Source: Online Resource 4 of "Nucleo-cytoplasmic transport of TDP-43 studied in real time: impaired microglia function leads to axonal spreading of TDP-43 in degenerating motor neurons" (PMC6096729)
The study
The authors express fluorescently tagged human TDP-43, a protein linked to ALS and frontotemporal lobar degeneration, in single spinal motor neurons of living zebrafish larvae. They injure a chosen neuron with a focused 405 nm (UV) laser and film it by confocal microscopy, with microglia present or depleted.

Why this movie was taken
It belongs to the experiments in larvae injected with a PU.1 (spi1b) morpholino to deplete macrophages/microglia, injured at 72-120 h post-fertilisation (condition inferred from the text; the caption does not state it). Magenta is mnx1-driven mTagBFP, marking cytoplasm; green is mnx1-driven eGFP-tagged wild-type human TDP-43. It is a single merged view. The opening frame, labelled Pre-UV, outlines the "Nucleus" and "Cell Body" of the green-labelled neuron; later frames are labelled Post-UV. Neighbouring magenta cells also express mTagBFP. The printed clock ends at 335:40, apparently min:s. Scale bar 2 µm.

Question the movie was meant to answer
After UV injury, do the neuron's shape and the location of its TDP-43 change, and if so how and when?

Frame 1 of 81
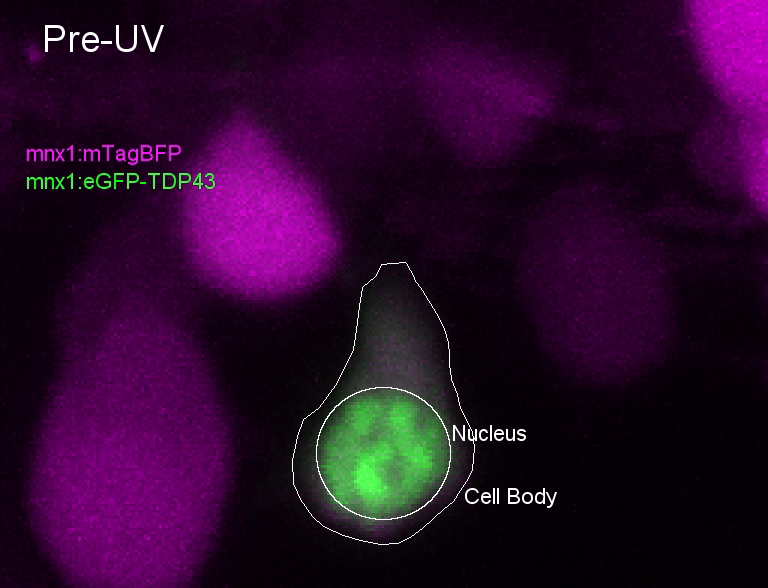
This spinal motor neuron keeps its TDP-43 where a healthy cell normally does, mostly in the nucleus. TDP-43 is an RNA-binding protein that controls splicing and RNA stability. It shuttles between the compartments: importins recognise its nuclear localisation signal, it leaves mainly by passive diffusion through the pores (PMC5935693), and assembly on nuclear RNA into large complexes helps hold it inside (PMC10931518), leaving a smaller cytoplasmic pool. Here eGFP-TDP-43 fills the roughly 5 µm nucleus unevenly, with brighter patches around dimmer gaps. The patches are probably RNA-rich domains, and the gaps may be nucleoli or dense chromatin, which TDP-43 tends to avoid.

The soma is intact and teardrop-shaped, tapering to what is probably the base of its main neurite. mTagBFP fills this cell at a moderate level, well below its brightest neighbour but similar to others, and a TDP-43 signal roughly a third as bright as the nucleus accompanies it into the taper. Neighbouring mnx1-expressing cells carry mTagBFP with little or no TDP-43, only a trace of eGFP-like signal in the nearest one, so they can serve as uninjured references for shape.

The laser will stress or kill this one neuron, testing whether its nuclear retention and its shape hold. TDP-43 could move out through failed import, loss of nuclear RNA binding or a leaking envelope, and could then disperse or aggregate. With microglia presumably depleted, debris might also persist longer. This frame precedes injury, so it sets the baseline: a compact nuclear pool and a smooth soma.

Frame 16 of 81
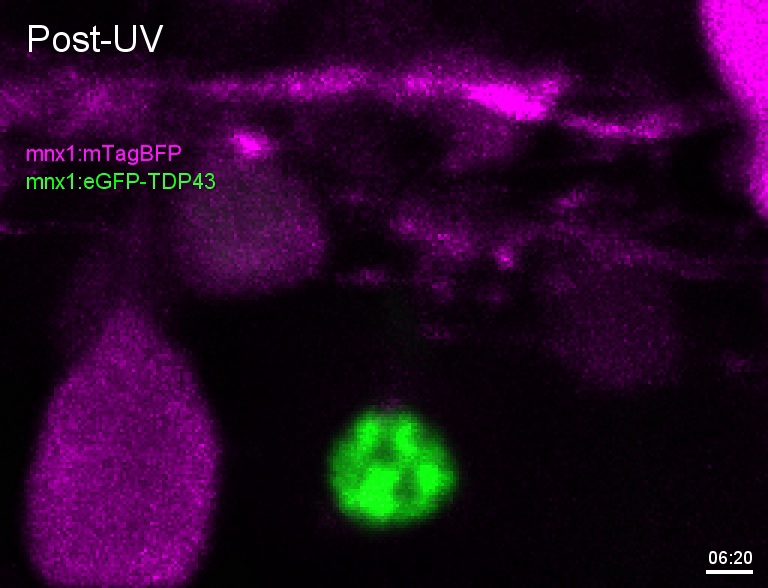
At about six minutes after the UV injury, the neuron still holds its TDP-43 in the nucleus. The eGFP-TDP-43 pool stays compact and round with a sharp edge, its bright patches still surrounding dimmer gaps. The nuclear envelope has therefore probably not ruptured, and import and RNA binding still seem sufficient to retain the protein. The laser has caused no immediate spill, so any later release would more likely come from a slower injury response than from direct rupture.

The cytoplasmic mTagBFP has lost roughly four-fifths of its signal in this cell, while the large neighbour keeps its own. Because 405 nm light excites and can bleach mTagBFP, local bleaching by the laser probably explains much of this. The nearest neighbour dims by more than half as well, and neurites come newly into view, so the optical section or display has also changed. Cytoplasmic TDP-43 falls to a trace in the taper while the nucleus looks brighter; the same imaging change could do this, so it need not mean that TDP-43 was drawn into the nucleus or that the cytoplasm leaked. A faint trace of TDP-43 still marks the taper, so the process has not clearly retracted. Soma shape cannot be judged yet.

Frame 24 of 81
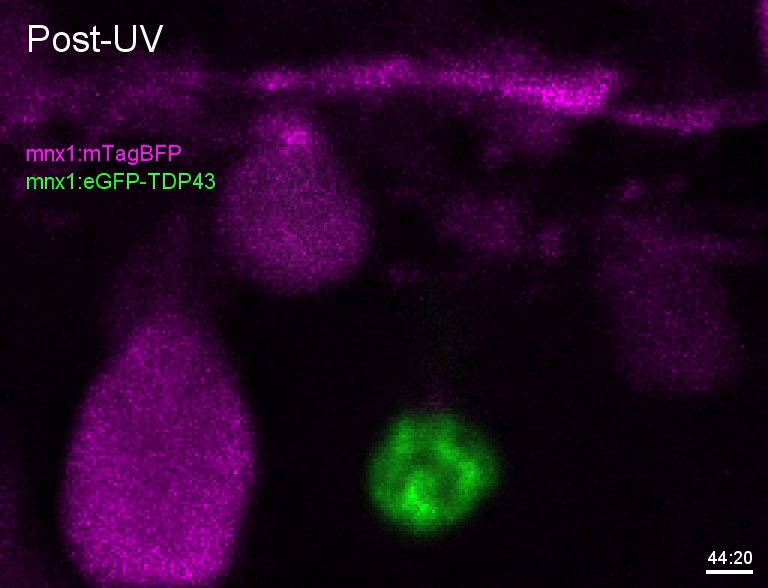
Between about 6 and 44 minutes after the injury, the neuron keeps TDP-43 in its nucleus, although the eGFP-TDP-43 signal dims by about a third. The nucleus keeps nearly the same width and a clear edge, which argues against the shrinkage and condensation of advanced apoptosis. The same patches and gaps persist, and from about 19 minutes on they dim in proportion, so TDP-43 has not visibly left its RNA-rich sites. The gaps only look clearer because the brightest patches no longer saturate the display.

The nearest neighbour's weak eGFP-like signal falls by a similar or larger fraction over the same period, so bleaching or a slowly changing optical section can account for the dimming without any loss of TDP-43 from the nucleus. No matching cytoplasmic rise appears. Released protein could be too dilute to see in the larger soma, so slow leakage is possible but not shown.

A trace of mTagBFP persists where the taper meets the nucleus, so some cytoplasm remains there. The injured neuron and its neighbours shift together, indicating tissue drift rather than migration.

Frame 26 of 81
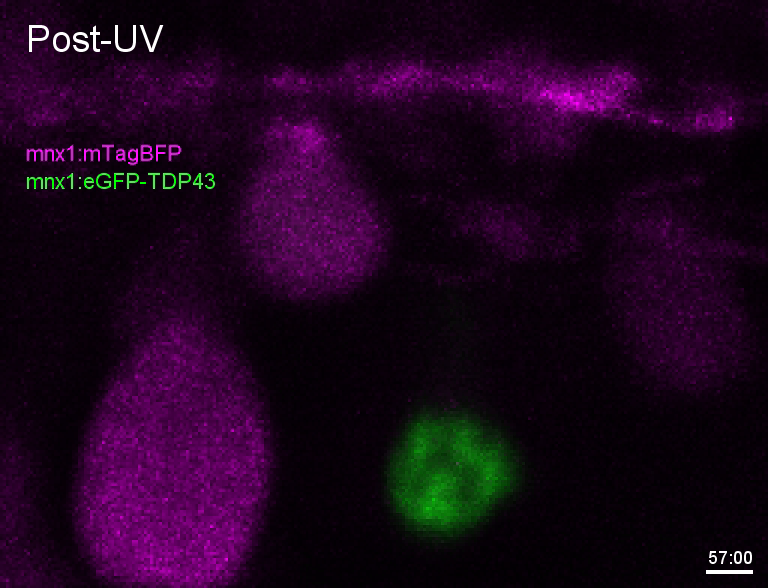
At 57 minutes after the injury, the neuron still keeps its TDP-43 in the nucleus, but the eGFP-TDP-43 signal now falls faster, by about another third in 13 minutes, and its internal pattern softens slightly. The lobes around the central gap keep their arrangement and the nucleus stays about the same size. The neighbours' mTagBFP dims over the same minutes, so a shifted optical section probably explains part of the loss and could also blur the patches. TDP-43 may be loosening from RNA-rich sites and spreading into the nucleoplasm, but the softening is small and this is only a guess.

A barely detectable eGFP-TDP-43 haze lies along the expected path of the taper, much as it did at 44 minutes. It probably marks remaining proximal process, but it has not strengthened, so the dimming cannot be read as export or leakage. No aggregates, nuclear fragments or visible soma swelling appear. If the UV has started a death program, it has not yet visibly broken nuclear retention.

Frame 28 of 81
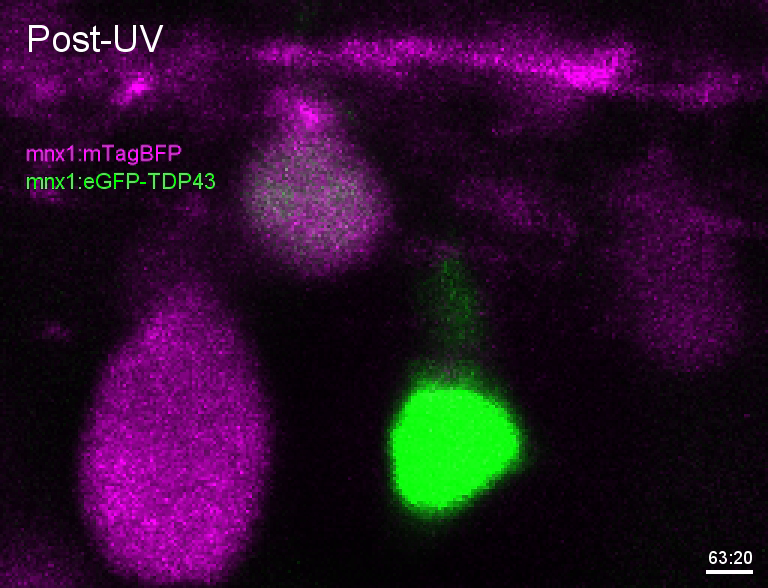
The neuron has kept both its nuclear TDP-43 pool and its proximal process through the first hour after injury. The eGFP-TDP-43 signal jumps between 57 and 63 minutes, but the eGFP-like signal of the nearest uninjured neighbour rises about sevenfold and all mTagBFP signals rise too, so detection or display was made more sensitive. New synthesis could hardly brighten the neuron this much in six minutes, and the taper's stronger signal cannot be counted as export.

What the brighter view does show is a weak, diffuse TDP-43 pool in the taper, sharply outweighed by the nucleus. The process therefore has not retracted, and its earlier disappearance mostly reflected poor detection.

The nucleus looks more angular, with a flattened lower flank. The brighter display makes its profile broader, but once that is allowed for it is about the same size or slightly smaller than at 57 minutes. It may be starting to deform or shrink slightly as the cell is stressed, though a shifted optical section could do the same. Saturation hides the internal patches, so loosening from RNA-rich sites can no longer be judged.

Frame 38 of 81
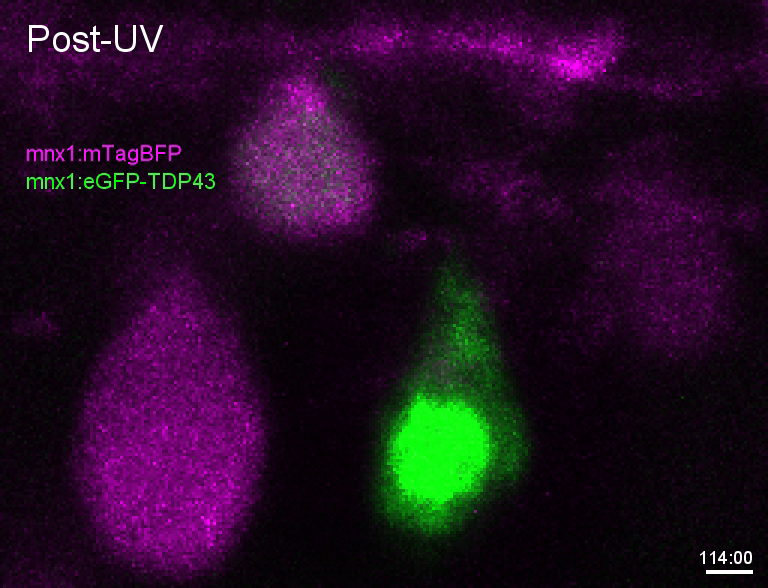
The neuron now appears to be losing its nuclear retention of TDP-43, the first convincing redistribution since the injury. The bright nuclear profile narrows gradually from 63 minutes and rounds up by about 101. Until about 95 minutes the nearest neighbour's eGFP-like signal dims as well, so part of that early narrowing is probably an imaging effect. After 95 minutes the neighbour holds steady, yet the profile keeps narrowing and cytoplasmic eGFP-TDP-43 more than doubles by 114, fastest between 101 and 114, filling the taper and revealing a rim of soma around the nucleus. Higher detection sensitivity cannot explain this.

The nucleus is probably shrinking: cytoplasm now occupies the flank it filled at 63 minutes. Because the core is saturated, though, lost TDP-43 would also make it look smaller, and a shifted optical section could expose more soma.

The cytoplasmic pool is diffuse, without visible aggregates, and the nucleus stays much brighter. That gradual spread suggests failing import, weakened nuclear RNA binding or leaky pores rather than sudden envelope rupture; in apoptosis, caspases can cleave pore proteins and raise envelope permeability early (PMC7184752), although no caspase reporter is present here. The soma remains teardrop-shaped and attached to its process.

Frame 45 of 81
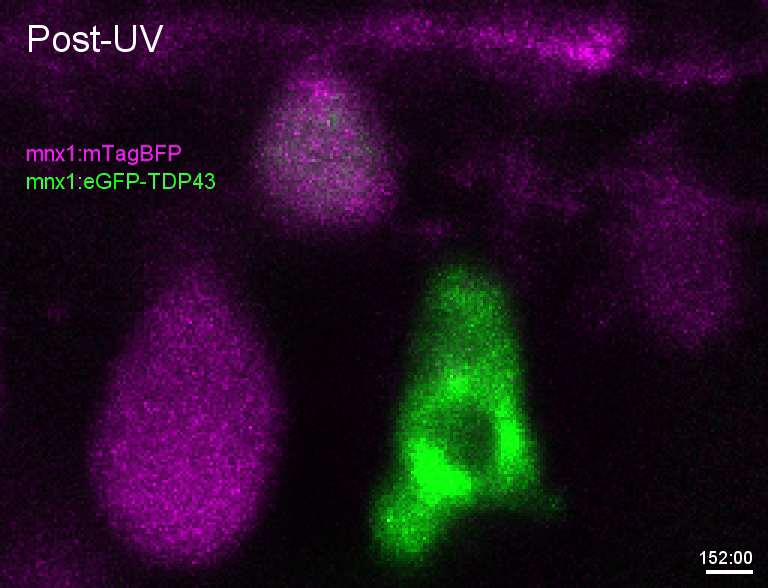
The neuron's nuclear TDP-43 compartment is now breaking down, and its soma is losing its shape. The compact pool elongates by 120 minutes, becomes notched by 127, and by 133 splits into bright patches around a dim gap. By 152 minutes, crescents border a round, TDP-43-poor space, while eGFP-TDP-43 has brightened throughout the soma and taper. The nearest neighbour's signal stays steady, supporting redistribution within this cell.

The crescents may be TDP-43 still bound at the nuclear margin, with condensed chromatin or an emptied nuclear interior between them. A vacuole displacing the remaining pool is also possible, since no nuclear marker defines the envelope. The patches shift and reshape, so they cannot be called aggregates. Loss of the round boundary makes a failing nuclear barrier more likely than before.

The soma begins to skew at the same time: from about 120 minutes its base, opposite the taper, extends into a lopsided lobe. The taper then blunts and broadens, and by 152 minutes the base is concave between two protrusions. Neighbours keep their smooth outlines, so this probably reflects cytoskeletal collapse or blebbing in the injured neuron.

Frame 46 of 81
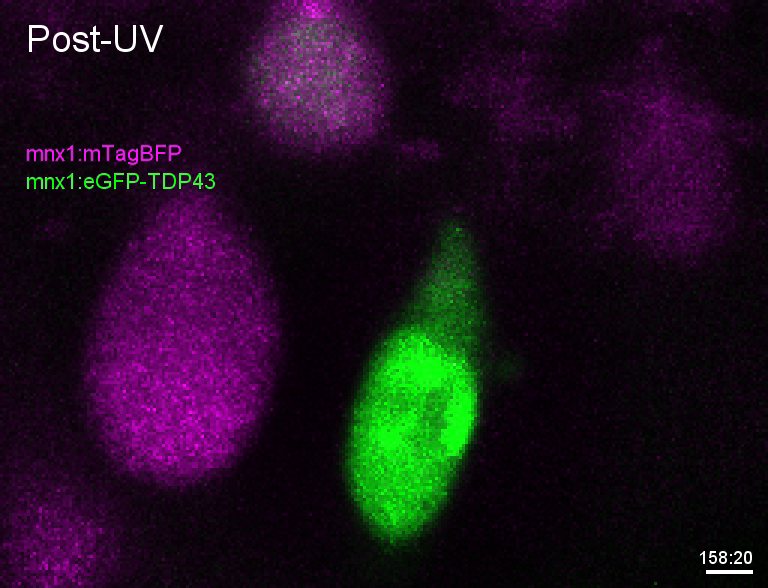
The injured neuron abruptly changes shape, its notched, two-pronged soma becoming a smooth, compact ovoid within about six minutes. Bright eGFP-TDP-43 now fills most of that ovoid, and no separate round nuclear pool can be picked out. The dim gap has shrunk to a narrow pocket beside one remaining bright crescent, so it was not a stable void. TDP-43 is probably mixing between the former nuclear and cytoplasmic spaces, although a different optical section could also alter the gap.

The taper narrows and dims, with a clear step in signal where it meets the soma. Contraction may have driven cytoplasm into the cell body, or the neck may be thinner or partly out of focus. Neighbours keep their shape as the tissue drifts, but the injured soma lags behind them, suggesting it is also moving or deforming locally. The earlier concavity and broad taper were therefore transient, favouring dynamic blebbing and contraction over fixed cytoskeletal collapse.

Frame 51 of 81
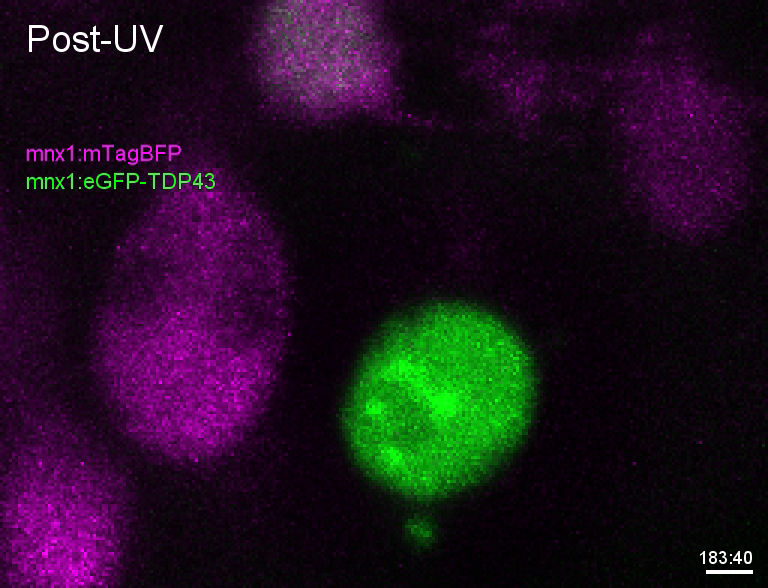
The injured neuron loses its teardrop form and rounds into a near-sphere. Its TDP-43-filled taper shortens steadily from 158 to 171 minutes, a broad bulge swells beside its base at 177, and by 183 the two have merged into a smooth outline. A small trace of mTagBFP stays in place where the taper had been, just beyond the retreating tip. The base of the process therefore probably survives while the soma withdraws its TDP-43-filled cytoplasm from it, leaving any connection too thin or too far out of focus to see. Cortical contraction would explain this. The cross-section also widens, so the soma may be taking up water, although focus is shifting (the large neighbour now shows dim patches).

At the opposite pole, the soma draws out a short tail that ends in a small eGFP-TDP-43-containing body at 183 minutes, perhaps a bleb on a thin neck.

TDP-43 now spreads almost evenly through most of the soma, so most of the former partition is gone, but a few bright foci still border a dim region toward one pole. These look like remnants of the crescents rather than new aggregates. That dim region widened again at 171 minutes, so its earlier shrinkage was not lasting mixing; it may be a collapsing, TDP-43-poor nucleus.

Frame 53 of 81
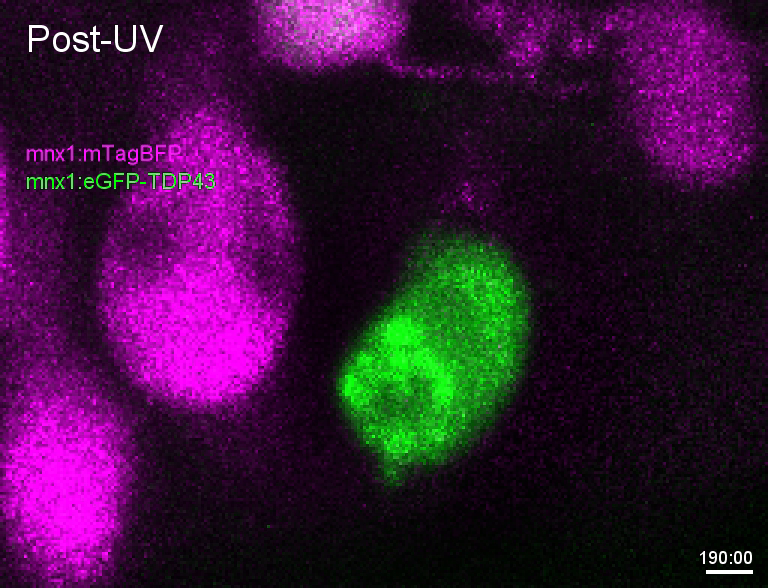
The injured neuron has not settled as a sphere: within about six minutes its soma lengthens into a lopsided ovoid, with a shallow indentation on one flank and a broad, dimmer end toward the former taper. This fits a cortex that still contracts and bulges, although all neighbours gain mTagBFP signal together, so detection has changed and refocusing may expose a different section too. The nearest neighbour's eGFP-like signal also rises, yet the injured soma's eGFP-TDP-43 does not, so it may already be losing some protein.

eGFP-TDP-43 now forms a broken ring of bright patches around a dim core, in the pole opposite the former taper, while the rest of the soma is dimmer and patchier. The ring may be TDP-43 retained around a collapsing nucleus, but a vacuole could produce the same pattern. These patches still trace a border rather than scattering as separate aggregates. The mTagBFP trace of the process base remains just beyond the dimmer end.

The small body seen at 183 minutes is replaced by a short protrusion attached to the soma, so it was probably a bleb on a thin neck that has retracted.

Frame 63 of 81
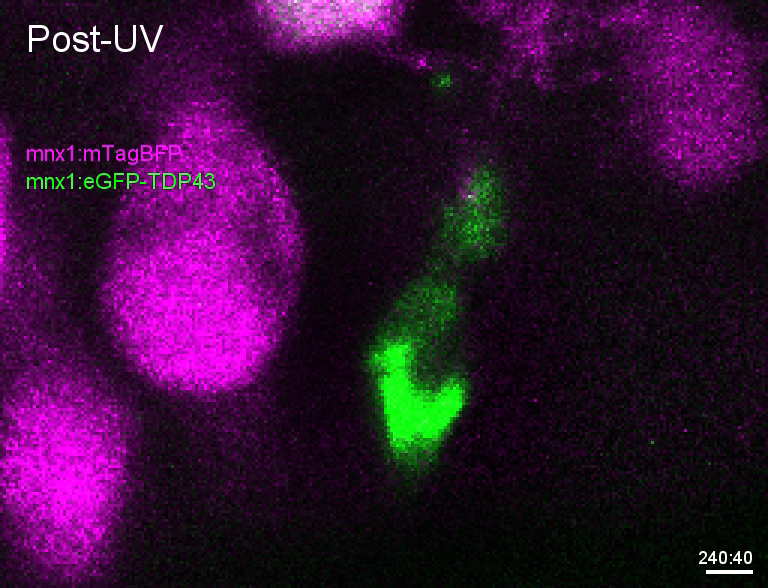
The injured neuron collapses abruptly: between 190 and 196 minutes its broad ovoid soma shrinks to a ragged ring of patches, and by 203 it is a narrow, irregular remnant about half as wide. Its total eGFP-TDP-43 drops by roughly 45% in the first six minutes and nearly 60% by 203, while neighbours keep their size and brightness, so a focus shift is unlikely to explain it all. Shrinkage alone would concentrate soluble protein, whereas the diffuse pool dims, so membrane rupture or leakage probably contributes; apoptotic fragmentation with pieces leaving the section remains possible.

At the same moment a dim bead of TDP-43, joined to the remnant by a thin neck, appears over the mTagBFP-marked base of the process, where almost none had been visible at 190 minutes. Cytoplasm was probably squeezed back into the surviving process as the soma collapsed, although it may have moved into focus.

What remains of the TDP-43 is concentrated in a cup around a dim pocket, which over the next 38 minutes thickens slowly into a bright V-shaped mass. It is probably TDP-43 held in or around a collapsed nucleus, though insoluble aggregation is now harder to exclude. A small TDP-43 spot beyond the bead gradually brightens, possibly a neurite fragment. The remnant persists, as expected if microglia are depleted, but microglia are unlabelled.

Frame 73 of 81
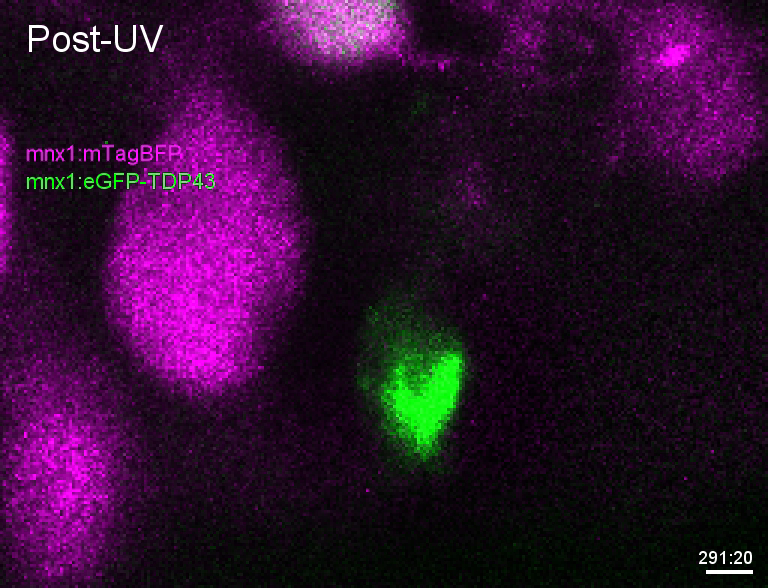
The dying neuron is losing its outlying soluble TDP-43 while a compact, dense pool persists in the soma remnant. The neck thins to a barely traceable thread by 266 minutes. The bead rounds up, slips to one side of the mTagBFP-marked process base by about 260 minutes and dims, then nearly vanishes between 285 and 291 minutes, while the mTagBFP trace stays where it was. This fits a bleb or detached fragment that leaks or breaks down beside a surviving piece of process, although it may have moved out of focus: the large neighbour's dim region also fills in, indicating a different optical section. The nearest neighbour keeps its eGFP-like signal, so lost sensitivity alone is unlikely.

The V-shaped mass shrinks slightly as its arm nearest the large neighbour fades and the other stays bright. Its persistence suggests TDP-43 held on condensed nuclear material or becoming insoluble, which location alone cannot separate. The spot beyond the bead fades too, so its earlier brightening was not lasting accumulation.

No engulfing cell is visible, but microglia are unlabelled, so clearance of the bead cannot be excluded.

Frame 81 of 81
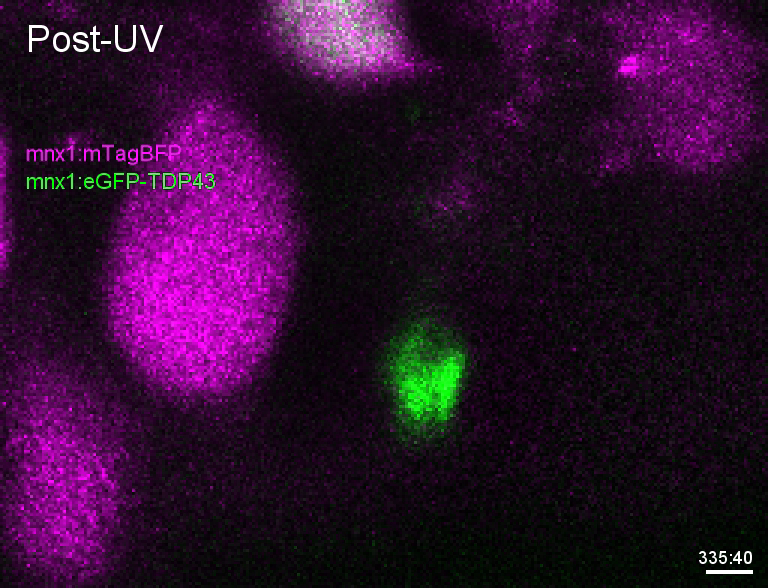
The injured neuron's remnant keeps contracting, and even its dense TDP-43 pool is now weakening. The diffuse eGFP-TDP-43 on the side toward the large neighbour draws in between 298 and 310 minutes, leaving a smaller, compact ovoid. At the same time the V-shaped mass's arm on that side brightens again, so its earlier fading was not lasting loss. From about 317 minutes the whole mass dims, and its notch reopens into a patchy interior.

The nearest neighbour keeps its eGFP-like signal, so bleaching or lower sensitivity alone is unlikely. TDP-43 may be degrading or slowly leaching from the corpse, but the large neighbour's changing outline indicates a shifting optical section, which could contribute. This weakening makes a fixed, insoluble aggregate less certain without excluding it.

The neuron regains neither its teardrop shape nor a distinct nuclear pool. Its remnant persists more than five hours after injury, as expected with poor microglial clearance, though microglia are unlabelled and depletion cannot be confirmed here.

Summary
A healthy motor neuron keeps TDP-43 mostly nuclear by importing it through nuclear pores and, from other work, partly by assembling it on RNA (PMC10931518). Before UV, this neuron has a patchy nuclear eGFP-TDP-43 pool, a weaker cytoplasmic pool and a teardrop soma. For over an hour after injury, that partition holds; the early dimming of the nucleus is largely shared by a neighbour and is probably imaging. The bright nuclear profile narrows gradually from 63 minutes, and from 95 to 114 minutes diffuse TDP-43 more than doubles in the taper and appears around the nucleus, probably because import, RNA binding or the nuclear barrier is failing. The compact pool breaks up between 120 and 152 minutes, leaving bright crescents around a TDP-43-poor space.

The soma skews from about 120 minutes, becomes notched by 152, rounds up by 183 while withdrawing from its process, and turns lopsided by 190. Between 190 and 196 minutes it collapses, losing nearly half of its eGFP-TDP-43 in one step, and is a narrow remnant by 203. A dense TDP-43 mass persists to 335:40, dimming late, and an mTagBFP trace of the process base also remains. Neighbours keep their general form, so the injury response is local to this cell.

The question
Yes, both change, and this cell's sequence is fairly clear. TDP-43 stays nuclear through the first hour and until about 95 minutes (frames 26 to 34), spreads into the cytoplasm by 114 minutes (frame 38) and loses its compact nuclear pool by 152 (frame 45). Shape change starts as the nuclear pool breaks up: skewing from 120, notching by 152, rounding by 183 (frame 51) and collapse between 190 and 196, with a shrunken remnant at the end (frames 54 to 81).

The movie answers the question only partly. Focus and sensitivity changes at about 63, 158 and 190 minutes blur exact timing, and saturation and the lack of a nuclear marker hide how TDP-43 escapes. The mTagBFP in this cell is mostly lost after the UV, so the soma outline is visible only once TDP-43 fills it. One cell without an uninjured TDP-43 control, and with unlabelled microglia, cannot show a general effect or the role of depletion.

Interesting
1. TDP-43 redistributes after a delay of about 95 minutes, some 95 minutes before the soma collapses. Failing nucleocytoplasmic transport or leaky pores may therefore be an early step in death rather than a result of final rupture. I am fairly sure that release precedes collapse, but not that it precedes the first distortion of the soma, and not of the cause. Co-expressing an import reporter and a membrane-integrity dye would test it.

2. Bright TDP-43 patches border a round, TDP-43-poor space at 152 minutes, and a similar ring appears at 190. They could be TDP-43 held around a collapsing nucleus, or displaced by a vacuole. I am confident of the pattern and unsure of its identity. Labelled histone and lamin would separate these, and photobleaching recovery would show whether the TDP-43 is mobile.

3. The soma broadens and changes shape, then within about six minutes shrinks and loses roughly 45% of its eGFP-TDP-43 while neighbours hold steady and a dense pool remains. Shrinkage alone should concentrate soluble protein, so this leans toward swelling and rupture, although the same kind of 405 nm injury elsewhere gave shrinking, blebbing neurons with apoptotic features (PMC4553390). Confidence is high for the collapse and low for the mechanism. Volumetric imaging with a caspase reporter, propidium iodide and labelled microglia would distinguish leakage, apoptosis and uptake.

